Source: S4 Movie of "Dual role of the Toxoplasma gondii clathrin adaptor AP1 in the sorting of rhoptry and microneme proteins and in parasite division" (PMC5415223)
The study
The authors remove or over-express the μ1 subunit of AP1 in Toxoplasma gondii, a parasite that multiplies inside a vacuole in a host cell, and test the consequences for the parasite.

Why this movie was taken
It is part of the egress assay. Parasites growing in human foreskin fibroblasts were given 50 nM rapamycin for 6 h, which makes DiCre recombinase cut out the μ1 gene and switch on YFP, then grown for 24 h more. Only a minority of parasites recombine: YFP-positive (green) ones are μ1 knock-out, YFP-negative ones are the controls. Egress was triggered with 2 µM calcium ionophore A23187. Live imaging at 37°C, inverted microscope, 40X objective. Panels: left, YFP; middle, transmitted light; right, merge. The printed clock runs from 00:00 to 09:40, read as min:s (recordings lasted 10 min). A white arrowhead is present in the last frame. Scale bar length not stated.

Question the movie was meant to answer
After the ionophore, what do YFP-positive and YFP-negative parasites each do, and when?

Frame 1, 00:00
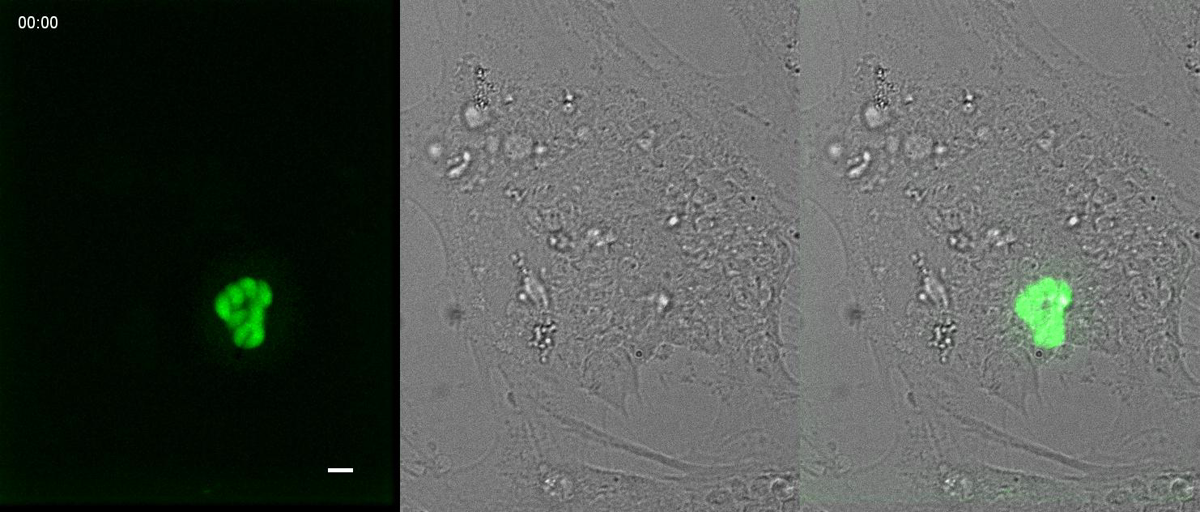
A cluster of *Toxoplasma* tachyzoites that have lost the μ1 gene sits intact inside a fibroblast, in what is presumably a single parasitophorous vacuole. Roughly eight YFP-positive bodies press together like a rosette with sharp outer borders, so none has left. All are bright, as expected if they descend from one parasite that recombined early; YFP reports the excision, though, not how much μ1 protein remains. That they multiplied at all implies division continued for some rounds.

In wild-type tachyzoites, a rise in cytosolic calcium activates calcium-dependent kinases, which trigger microneme secretion and motility. The pore-forming protein PLP1 then damages the vacuole membrane, while secreted adhesins, coupled to the actin-myosin motor, let parasites glide out. A23187 imposes that calcium signal directly, bypassing the natural cues. AP1 sorts cargo at Golgi and endosome-like membranes, so losing μ1 could starve the micronemes of the proteins egress needs. The experiment asks whether parasites without μ1 can still answer calcium.

The YFP-negative controls must be sought in transmitted light, where the coarsely textured region around the cluster probably holds vacuoles, but individual parasites cannot be securely resolved against host cytoplasm. Nothing here yet shows a response in either population.

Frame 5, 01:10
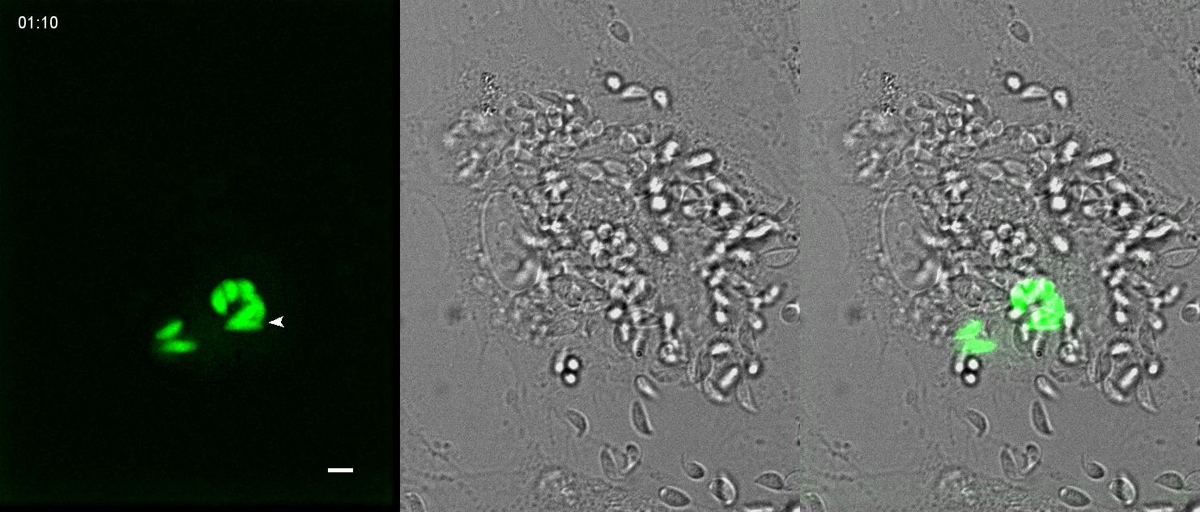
Calcium drives YFP-negative parasites out first, although the μ1 knock-outs seem to respond almost as early. By 00:17 separate crescent-shaped controls already lie just outside the infected cell, and they keep dispersing. Those lining the far lower-right edge probably come from a second infected cell there. Other controls, especially at the upper left, remain crowded, so egress is not synchronous. This confirms that the coarse texture was packed parasites. The host cytoplasm is breaking up, and what looks like its nucleus now has a sharp outline.

The knock-outs appear to rearrange inside their rosette by 00:17, though a focus change could add to this, and clearly by 00:35. At 00:52 two slide from its lower edge, and by 01:10 they have moved about one and a half body lengths and lie just clear of it, while roughly six stay in an arc. Elongated bodies moving in one direction suggest active gliding, so some knock-outs probably still secrete adhesins and run their motor, perhaps on residual μ1 or micronemes made before its loss. Neighbours or host lysis could have opened the vacuole for them. The arrowhead marks the group left behind, whose lag is still too short to call a block.

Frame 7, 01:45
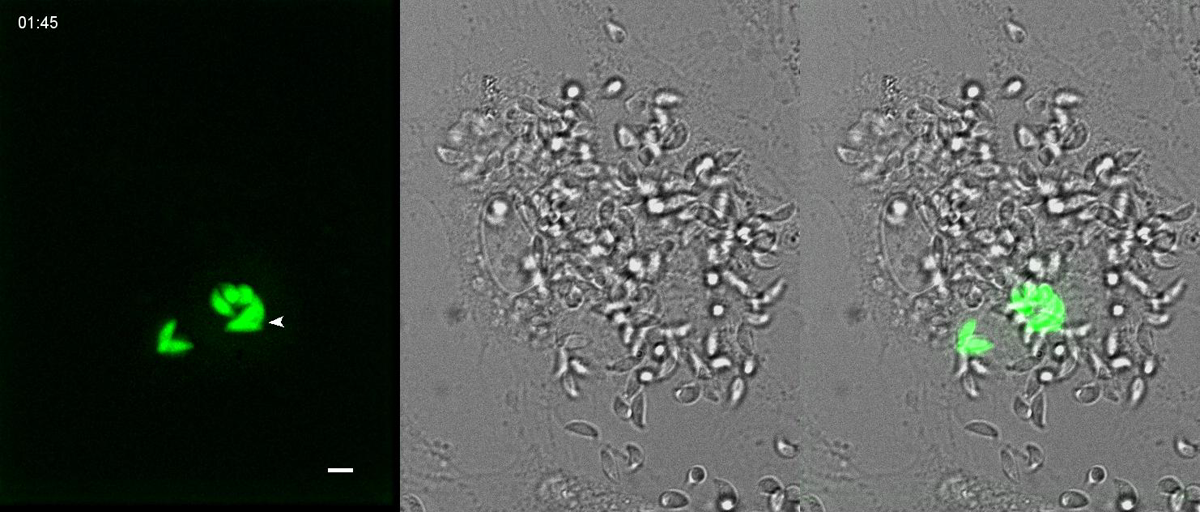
The controls keep leaving while the μ1 knock-outs nearly stop, so the two populations are diverging. Within 35 s, YFP-negative parasites fan out through the collapsing fibroblast. The tight group just above the rosette loosens into separate bodies, and a crescent now projects from the crowded upper-left region. Many controls switch between bright, round, end-on profiles and flat crescents from one frame to the next, as expected of parasites that pivot and glide under high calcium.

The two escaped knock-outs only swing together into a V by 01:28 and then barely move, although YFP-negative neighbours beside them keep reorienting. This weakens the earlier suggestion of active gliding: their exit may have been a brief burst or a passive push. The remaining arc shifts slightly but releases nobody. Calcium probably reaches them too, so limited microneme adhesin supply is a plausible cause, though an intact vacuole membrane around the arc would also hold it.

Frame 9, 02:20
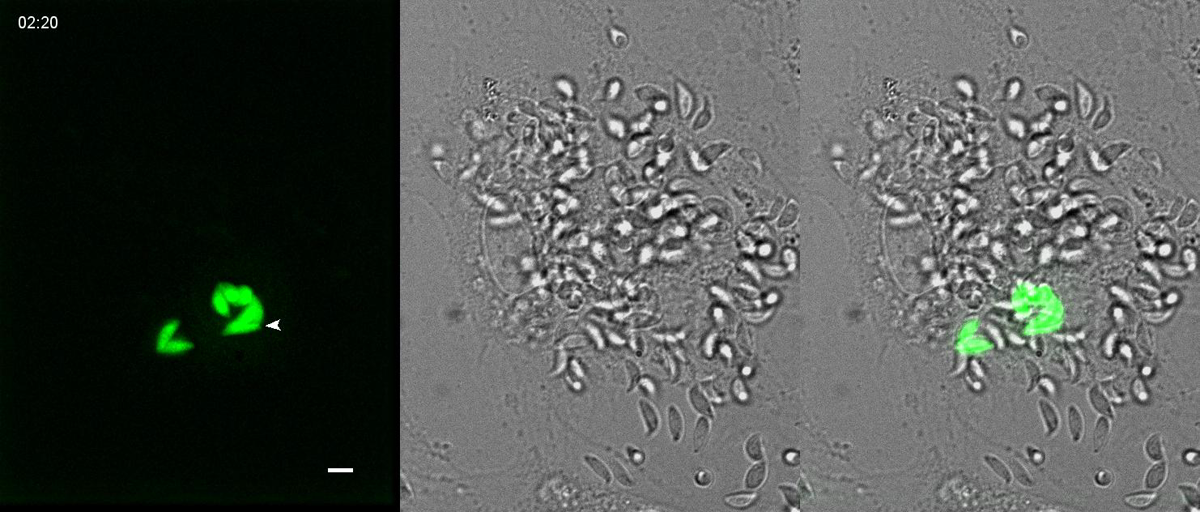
The μ1 knock-outs have now stalled whether in or out of the rosette, while the controls keep moving. Over 35 s the V of two escaped parasites holds its place and angle, and the arc releases nobody; its lowest member only tilts slightly. YFP-negative crescents meanwhile spread into open space below the infected area and beyond its upper right, though others remain crowded at the upper left.

Several slender YFP-negative bodies also appear in the gap between the V and the arc. Parasites can evidently move through that collapsed cytoplasm, so debris is unlikely to be what holds the V. Because the V is already out of the rosette, an intact vacuole could explain only the arc's delay. The pair's stillness fits weak motility, probably too few functional adhesins at the surface. The two parasites also keep meeting at one end, so they may still be joined there: sister tachyzoites normally stay linked at their posterior ends until egress (PMC5375643), and in the study's S3 movie μ1 knock-outs fail to separate clearly after budding. Both groups stay bright, so the knock-outs have not lysed and leaked their YFP. Failure to sense or sustain the calcium signal cannot be excluded.

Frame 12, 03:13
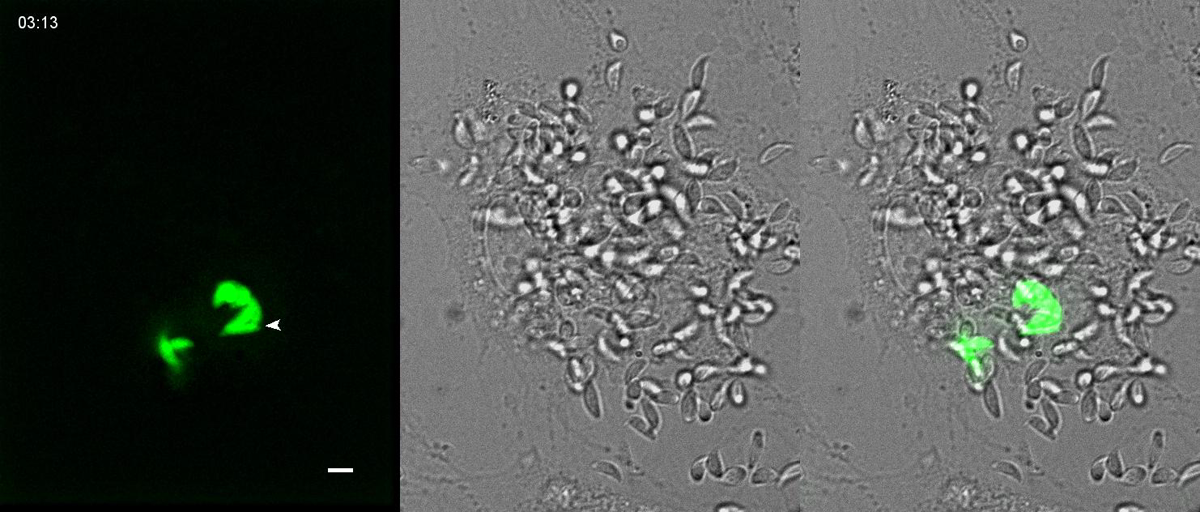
The μ1 knock-outs begin to stir again at 03:13, in the escaped pair and in the arc at once, but nobody leaves yet. The V holds until 02:38, closes slightly by 02:56, then breaks up by 03:13: its upward-pointing member loses its sharp outline, and a diffuse YFP streak extends downward. A parasite tilting out of the focal plane, or sliding down during the exposure, would explain this best. Leakage of YFP through a damaged membrane is less likely, because the blur stays local and the pair's total YFP does not fall.

The earlier verdict that this pair had stalled was therefore too firm. Yet YFP-negative bodies press against the V, so a push is as plausible as a weak burst of the knock-outs' own motor. The arc's upper members, until now separate lobes, swing together into one broad mass without leaving their place, while the wedge beside the arrowhead holds still. The controls keep reorienting and reaching open ground, including beyond the upper right, so their calcium-driven motility persists.

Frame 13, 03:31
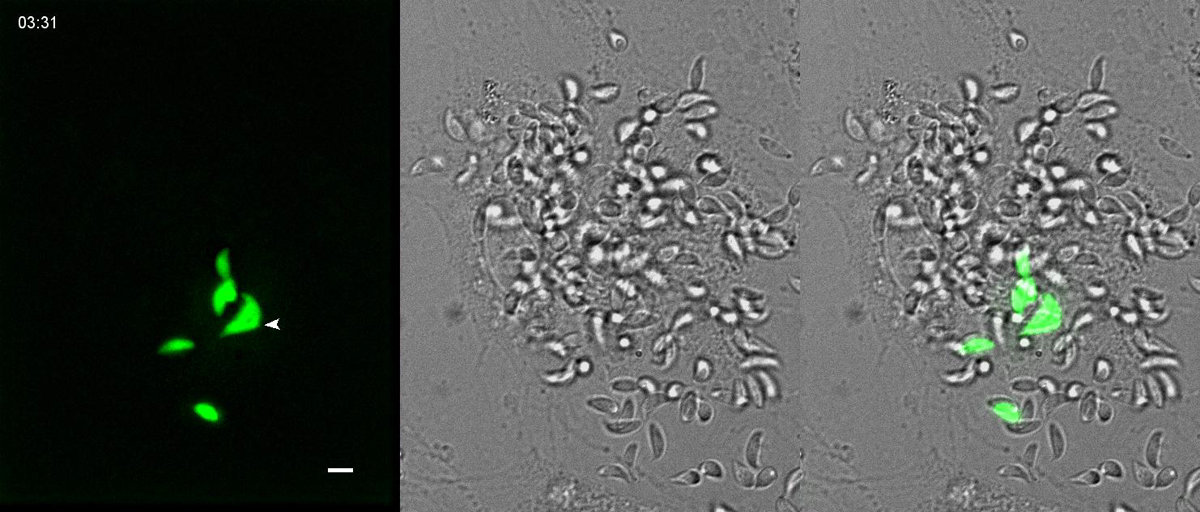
The μ1 knock-outs resume moving on two fronts, so their stall was a pause rather than a permanent arrest. One of the two escapees now lies about two parasite lengths below its partner, which keeps its place and shallow tilt; whatever held their ends together has let go. Both are compact and bright with sharp edges, so the earlier blur was a parasite tilting or sliding, not YFP leaking, and its streak pointed the way this escapee went. At least two body lengths in 18 s is fast enough for gliding and fits a short glide better than a push, though the path itself was not captured. Parasites lacking the adhesin MIC2 likewise start moving less often but reach normal top speed once they do (PMC5473411).

The arc also breaks open: one slender knock-out projects upward about a body length, a small clump sits below it, and a cleft separates the clump from the wedge beside the arrowhead, which holds its place. An intact vacuole therefore probably no longer confines the upper members. Some knock-outs evidently keep enough adhesin and motor function for intermittent movement, perhaps from residual μ1 or older micronemes. Controls keep spreading below and to the right, while the upper-left group stays crowded.

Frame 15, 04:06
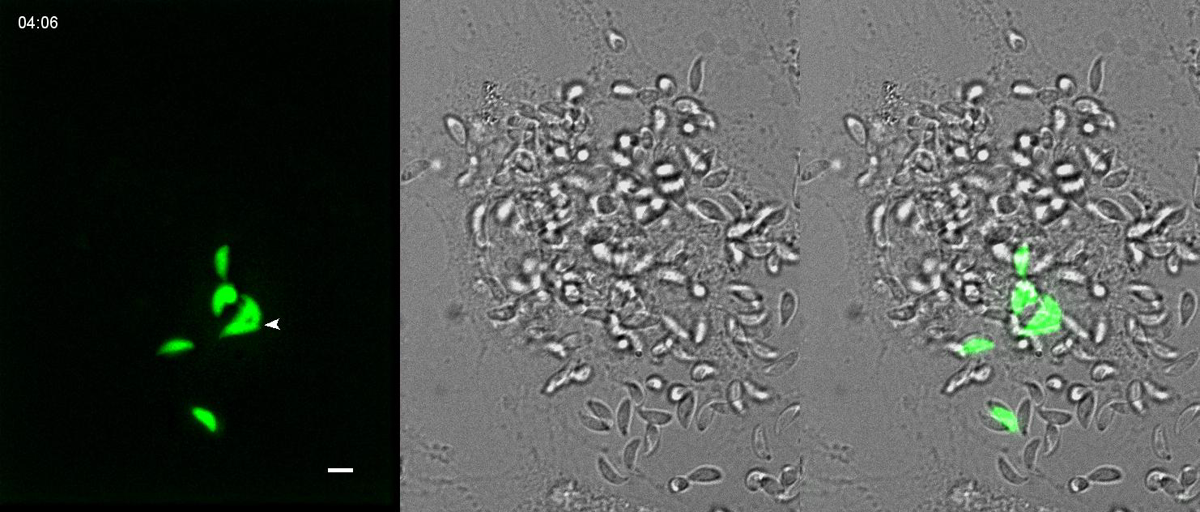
The μ1 knock-outs fall almost still again after their jump, so their motility looks like rare, short bursts, while many controls keep moving. Over 35 s the lower escapee only tilts more steeply and its outline lengthens, with little net travel, and its former partner holds its place. The slender parasite above the arc stays where it stopped. The clump beneath it merely becomes comma-shaped, and the wedge beside the arrowhead releases nobody.

The YFP-negative parasites on open ground do not rest. The aligned row at the lower right disperses, and crescents below the infected area change position and angle from frame to frame, many rounding up end-on and flattening again. Over the ruined host cell the controls move less, and those packed close to the knock-outs are already fairly quiet. The crowded upper-left group also seems to thin.

Since the arc has already come apart, its failure to disperse argues more for weak motility than for confinement, probably because too few adhesins sustain each glide. An unequal calcium response, or remnants of vacuole membrane around the wedge, remains possible.

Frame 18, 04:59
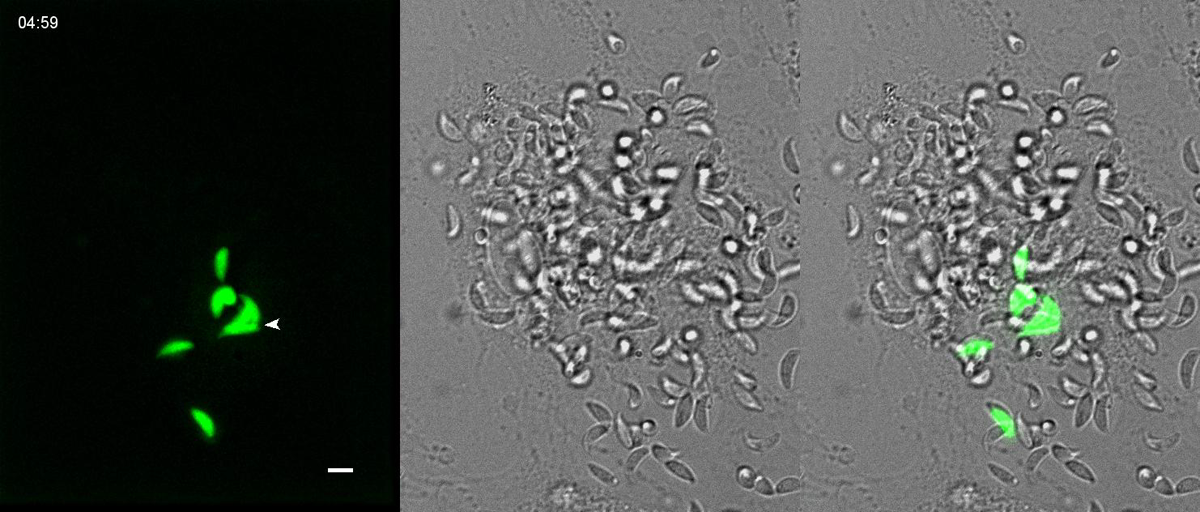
The μ1 knock-outs stay in a sustained pause for the whole 53 s. The two escapees, the slender parasite above the old arc, the clump and the wedge beside the arrowhead all hold their places, with only slight tilts, and YFP stays bright and compact, so nothing suggests lysis.

YFP-negative parasites keep reorganising around them. Elongated controls line up to the right of the wedge and then move off, and the crescent beside the lower escapee leaves it behind. By 04:59 controls just below the other escapee have rearranged against it without displacing it, so casual contact does not readily push a knock-out along. That favours a self-powered glide for the earlier jump, with this pause probably reflecting too little adhesin to start another.

The controls pause too: that same group sat still until 04:41, and small YFP-negative bodies tucked against the wedge barely move. Local trapping there therefore remains possible.

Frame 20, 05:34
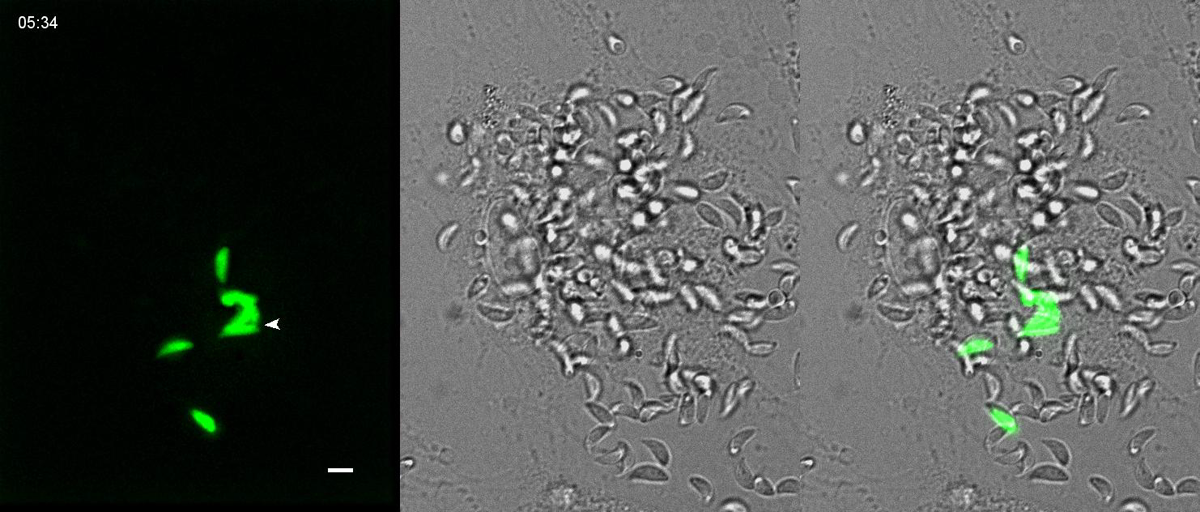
One μ1 knock-out group breaks the pause, but its movement carries nothing outward. In the comma-shaped clump the dense head stays within a few tenths of a body length, while the tail, which looks like a second, elongated parasite, swings up by 05:16 and already touches the wedge's upper tip. By 05:34 it stretches across the top of the wedge and closes the cleft between them. The separation reported at 03:31 was therefore not a first step out for this clump. A steady movement over both steps suggests one parasite pivoting or sliding over its sister, so the motor probably still works in short efforts without sustained outward gliding. YFP-negative bodies crowd that side, so a push cannot be excluded.

The wedge beside the arrowhead, the slender parasite and the two escapees keep their places, the lower escapee only tilting slightly. Over the same 35 s, controls regroup below the lower escapee, more crescents reach open ground beyond the upper right, and the crowded upper-left group loosens further. Calcium-driven dispersal thus continues in parasites that retain μ1.

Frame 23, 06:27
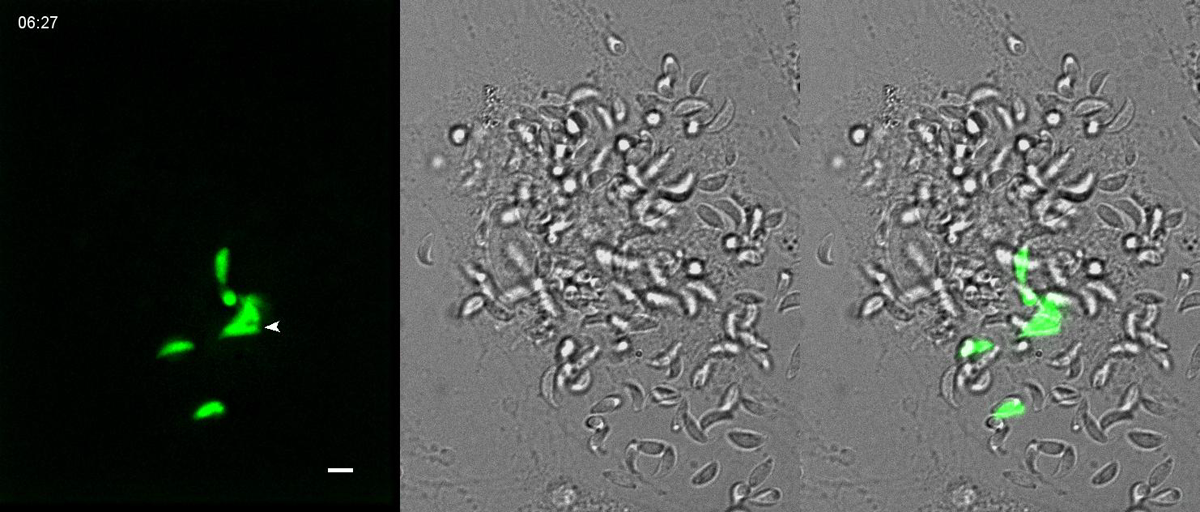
The μ1 knock-outs still make short moves that end close to where they began. By 05:52 the elongated parasite of the clump has finished its move over its sister: since 04:59 its YFP has shifted about one body length, from the outer side of the clump to the wedge's upper tip, where it now lies partly out of focus. The sister left behind shows a compact round profile, as if standing on end. That spot was already the dense head of the comma, so it was probably upright before it was uncovered. It holds its place to 06:27. Twirling upright, as tachyzoites can do on flat surfaces, would look the same, so it may not be idle. The elongated parasite has thus moved among its sisters, not away from them.

The lower escapee stays put until 05:52, blurs and curves by 06:09, then swings to the opposite tilt by 06:27, shifting less than half its length. Adhesion probably suffices for a pivot but not a sustained glide, although YFP-negative parasites touch it and could have nudged it. The wedge and the other two knock-outs stay in place. Controls keep shifting on open ground below and beyond the upper right.

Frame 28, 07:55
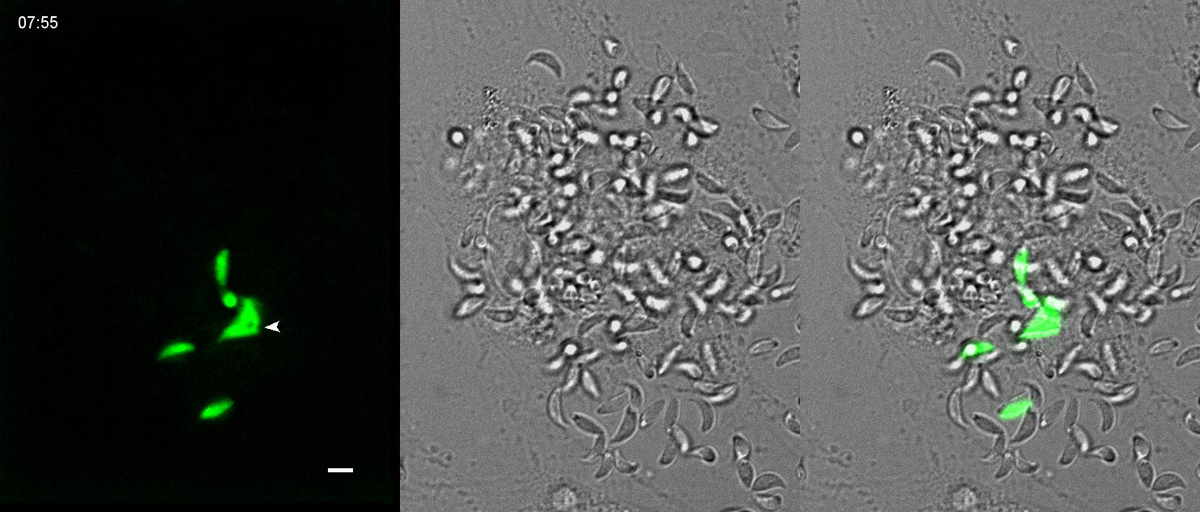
The μ1 knock-outs stay close to where they were for almost 90 s, and the one active parasite only pivots. The lower escapee foreshortens and steepens by 07:02, as if lifting one end, then lies long and flatter again by 07:37. Its lower end stays within about a fifth of a body length while the other end swings, so it is probably anchored there; its motor or a nearby parasite reorients it without producing a glide. The wedge, slender parasite and other escapee hold their places, and the round member has kept the same profile since 05:52. It could be twirling or simply stuck upright; its symmetry hides any rotation.

YFP-negative parasites regroup on open ground, and one crescent has settled beyond the upper edge. Over the ruined host cell, however, the controls have now become about as still as the knock-outs, and one crescent right beside the lower escapee hardly moves. An isolated control at the far left also barely moves until 07:37, then is gone by 07:55, probably by gliding off. A pause is therefore not itself a mutant trait; what still separates the groups is that controls keep appearing in new places. That is consistent with limited adhesin supply, though weak calcium signalling remains possible.

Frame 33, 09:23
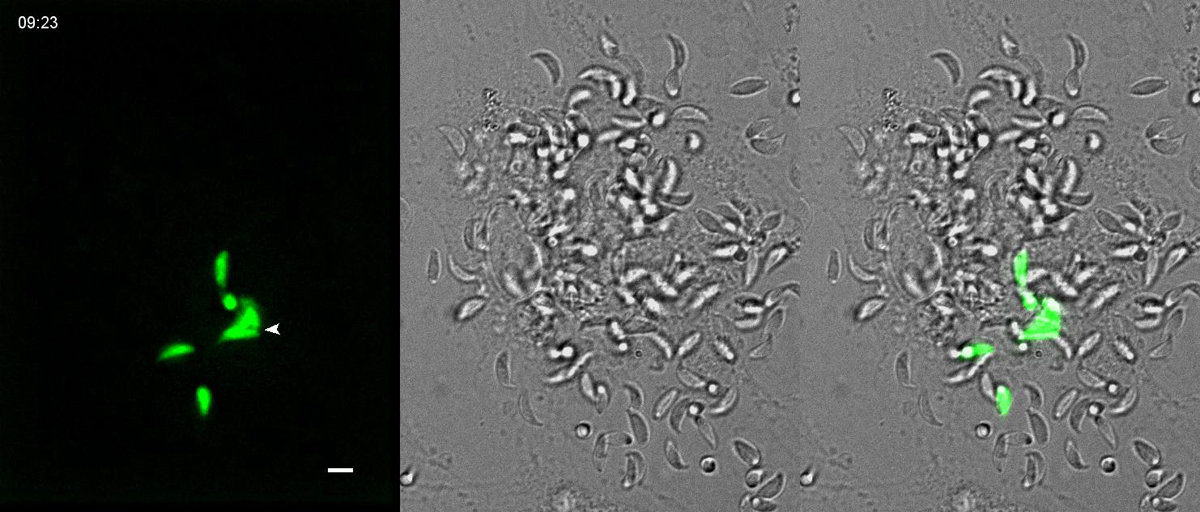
One μ1 knock-out turns steadily, but turning still does not become travel. Through 09:23 the lower escapee swings in one direction from nearly flat to slightly past upright, while its lower end stays within about a third of a body length and its body moves only about half a length. It therefore still looks tethered at that end, and its shortening profile suggests that it also tilts out of the focal plane. Such a consistent turn fits a weak effort of its own motor better than random knocks, although neighbouring controls could contribute. Probably it adheres at one point but lacks enough functional adhesin to pull the body forward.

The other knock-outs, including the wedge, hold their places and stay bright. YFP-negative parasites reach open ground on all sides: crescents arrive beyond the far left edge, and several more collect at the upper right. Many controls stay put, including a crescent above the infected area, one right beside the lower escapee and most of those over the ruined host cell, where they are now as still as the knock-outs. Incomplete dispersal is therefore shared, and in this interval only controls visibly reach new ground.

